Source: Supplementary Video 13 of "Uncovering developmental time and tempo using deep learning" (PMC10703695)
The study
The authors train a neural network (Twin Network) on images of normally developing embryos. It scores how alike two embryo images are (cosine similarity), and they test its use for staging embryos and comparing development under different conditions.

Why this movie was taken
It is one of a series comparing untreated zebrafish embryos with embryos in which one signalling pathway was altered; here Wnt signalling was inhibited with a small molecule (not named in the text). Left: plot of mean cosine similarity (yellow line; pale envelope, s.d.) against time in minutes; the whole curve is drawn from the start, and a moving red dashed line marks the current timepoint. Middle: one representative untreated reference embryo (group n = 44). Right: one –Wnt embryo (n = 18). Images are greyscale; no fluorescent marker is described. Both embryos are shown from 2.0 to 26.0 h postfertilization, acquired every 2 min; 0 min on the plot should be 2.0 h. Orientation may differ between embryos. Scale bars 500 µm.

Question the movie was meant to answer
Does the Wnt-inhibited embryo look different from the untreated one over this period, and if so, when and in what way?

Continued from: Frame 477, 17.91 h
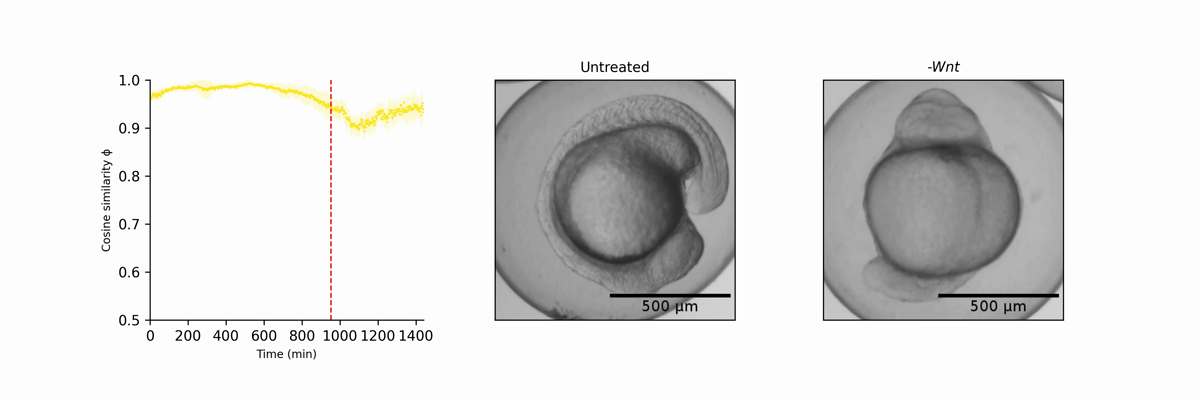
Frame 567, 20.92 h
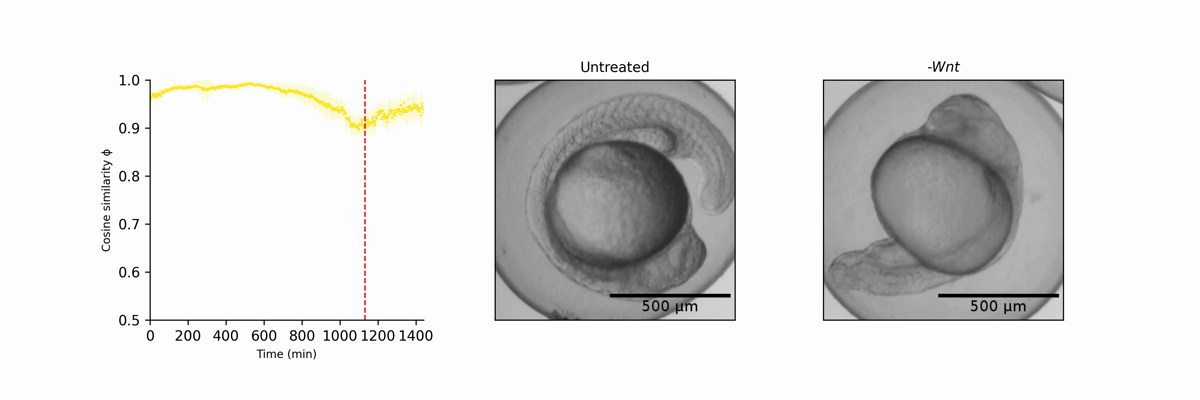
The untreated embryo lengthens and frees its tail while moulding the rear of its yolk. The posterior lobe narrows into a distinct yolk extension by about 19 h, supporting its earlier identification, and somite boundaries sharpen into chevrons. The body rolls abruptly near 19.55 h, and from about 20.05 h its posture changes between almost all successive samples within the chorion, with a full swing at 20.4 h that has reversed by 20.65 h. Growth cannot do this, so spontaneous coiling, driven by spinal circuits and trunk muscle, is the likely cause, though no contraction is caught.

The –Wnt embryo grows a tail steadily: the lobe's overhang doubles from about 80 µm at 18.1 h to 160 µm at 19.3 h. Chevron-like somite boundaries are visible in its trunk and tail by about 20 h, so segmentation occurs. From about 19.3 h the yolk beneath the tail base forms a dark-rimmed lobe, and by 20.9 h this is a short pouch, probably a late yolk extension. Posterior outgrowth is therefore delayed or reduced rather than absent; a thin trunk now visible along the yolk shows I underestimated axis length. The embryo shifts little until a small turn at 20.92 h.

Similarity falls steeply between 18.9 and 19.6 h, mostly before the repeated untreated turning, bottoms near 0.90 around 20 h, then edges up.

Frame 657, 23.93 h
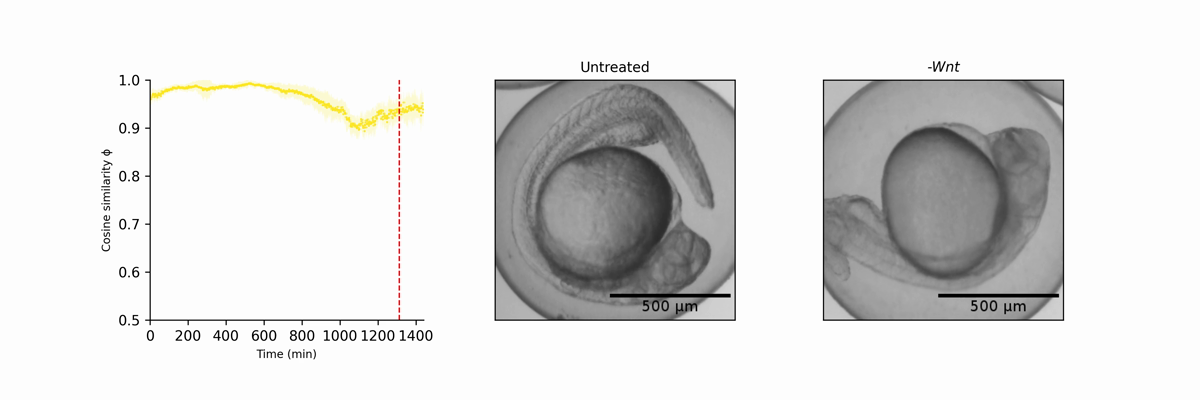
The untreated embryo keeps turning within its chorion, with its posture altered in almost every four-minute sample. Spontaneous coiling remains the likely driver, with touch-like reflexes possible by this age. The tail becomes longer, straighter and more tapered, the yolk extension lengthens, and from about 21.1 h the changing views reveal a rounded eye, then brain subdivisions. Somite addition is probably ending while trunk and tail tissue elongates.

The –Wnt embryo turns in steps, mainly between 21.4 and 21.7 h with a last shift at 22.2 h, into a clearer side view, then drifts by only about 20 µm. Weak or delayed motor activity could explain this, but so could confinement: its tail bends sharply near 21.6 h beside the chorion wall, and the tip now points back toward the dorsal side. The bent tip is in view, so the tail is clearly short. Its trunk carries a row of somite boundaries. Beneath it lies a blunt yolk pouch about 200 µm long, probably a short yolk extension, against roughly 300 µm in the untreated embryo at the start of this interval. The head shows a rounded outline, probably an eye, so anterior patterning is not grossly lost.

Similarity rises to about 0.94, perhaps as –Wnt tails catch up. Because untreated turning continues meanwhile, my suggestion that rolling deepened the dip looks weaker.

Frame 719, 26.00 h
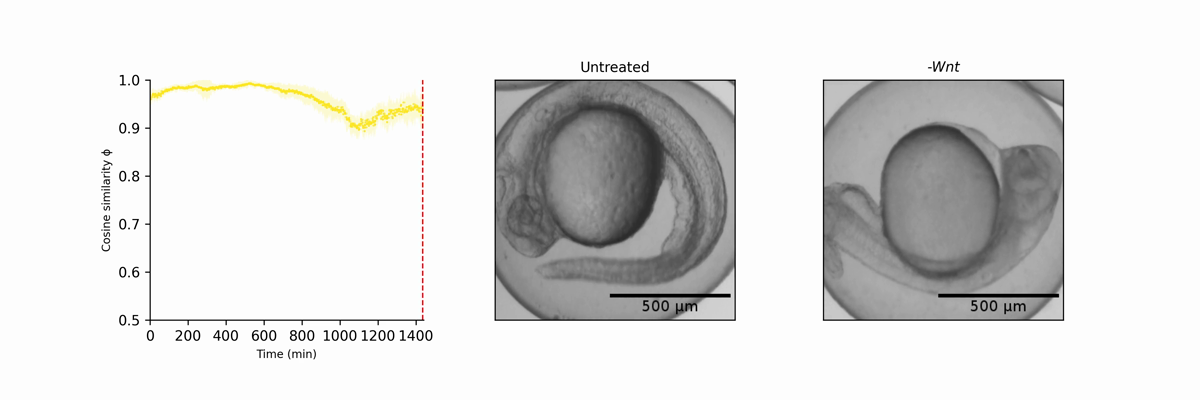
The untreated embryo refines its larval body plan while still turning within the chorion. Its head and tail swing to new places between successive views, as neural and muscle activity would produce. From 24.26 h the turns show an oval behind the eye that is probably the otic vesicle, and by 26 h the long, tapered tail sweeps back beneath the head.

The –Wnt embryo makes no lasting turn, but near 24.2 and 24.5 h it tilts and returns within minutes, as a weak twitch could cause. Its head otherwise sinks by about 70 µm as its tail bend rises, a slow rotation or unbending. The clear, membrane-bounded space between head and yolk widens; the untreated embryo shows a similar space in comparable views, so this is probably the normal pericardial region rather than swelling. The yolk pouch persists and lengthens along the trunk, so the yolk extension is late and short, not absent. The bent, short tail is the main remaining difference, and delay could explain much of the rest.

Similarity ends near 0.94, below its 0.99 peak. Wnt inhibition here spares early development and axis formation; divergence begins around 12 to 14 h, peaks near 20 h and recovers only partly. The score cannot separate form from movement, and possible inhibitor side effects remain.

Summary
Zebrafish embryos begin as blastomeres on a yolk cell (2 h). Maternal products drive cleavage, epiboly spreads the blastoderm, and gastrulation gathers cells into an axis. Wnt signalling, from other work, contributes to dorsal identity, convergent extension and tailbud maintenance.

Both embryos cleave to a fine-grained blastoderm by about 3.5 h, show germ rings by 6.6 to 7 h, probably finish epiboly near 10 h, and show an axis with two swollen ends by 12 h. The untreated embryo shows somites from about 12.9 h, overhangs its tailbud from 15 h, forms a distinct yolk extension by about 19 h, and then turns repeatedly, probably by coiling. By 26 h it has an eye and a long, tapered tail.

The –Wnt embryo enlarges its presumed head by 14.5 h. Its tailbud overhangs the yolk from about 17 h, somite boundaries are visible by about 20 h, and a short yolk pouch, probably a yolk extension, forms by about 21 h. By 26 h it has a head, a probable eye, a segmented trunk and a short, bent tail.

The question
Yes, but the movie answers it only partly. The embryos look broadly alike through gastrulation (9.09 h). The –Wnt axis appears shorter by 12.16 h, and the difference is clear at 17.84 h, when the untreated embryo has a long, curved, segmented tail and the –Wnt embryo only a tail lobe overhanging by about 75 µm. Tail outgrowth and yolk extension then follow about two hours late, so delay explains much of the difference. The tall head and short, bent tail suggest some real change of form, and match the enlarged heads and shortened tails reported for Wnt loss (PMC10250202).

Group similarity peaks near 0.99 around 11 h, bottoms near 0.90 around 20 h and ends near 0.94. Differing orientations, one embryo per group, no untreated-versus-untreated baseline curve and an unnamed inhibitor leave onset and cause uncertain.

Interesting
1. Posterior structures appear in the –Wnt embryo, but about two hours late (tail overhang 17 versus 15 h; yolk extension about 21 versus 19 h). Fewer tailbud progenitors could slow elongation, or the whole embryo could lag. I am moderately confident of the delay in this embryo, not of the cause. Side-view imaging of many embryos, with *tbxta* and *tbx16* staining, somite counts and inhibitor washout, would test it.

2. The –Wnt embryo makes a few turns near 21 to 22 h and brief tilts near 24.2 and 24.5 h, while the untreated embryo turns almost continually after about 20 h. Motor circuits or muscle could be weak or late, or a bent tail against the chorion could resist turning. Confidence in a motor defect is low. Fast video of dechorionated embryos, touch tests and spinal calcium imaging would separate these.

3. The dip near 20 h is not peculiar to Wnt. The Shh- and PCP-inhibited curves in the same series, shown beside the same reference embryo, also fall from about 13 h and reach low values near 19 to 21 h. Part of the dip may reflect how the reference group changes as tails grow and coiling starts. An untreated-versus-untreated curve, and scoring of immobilized, aligned embryos, would show how much belongs to Wnt.

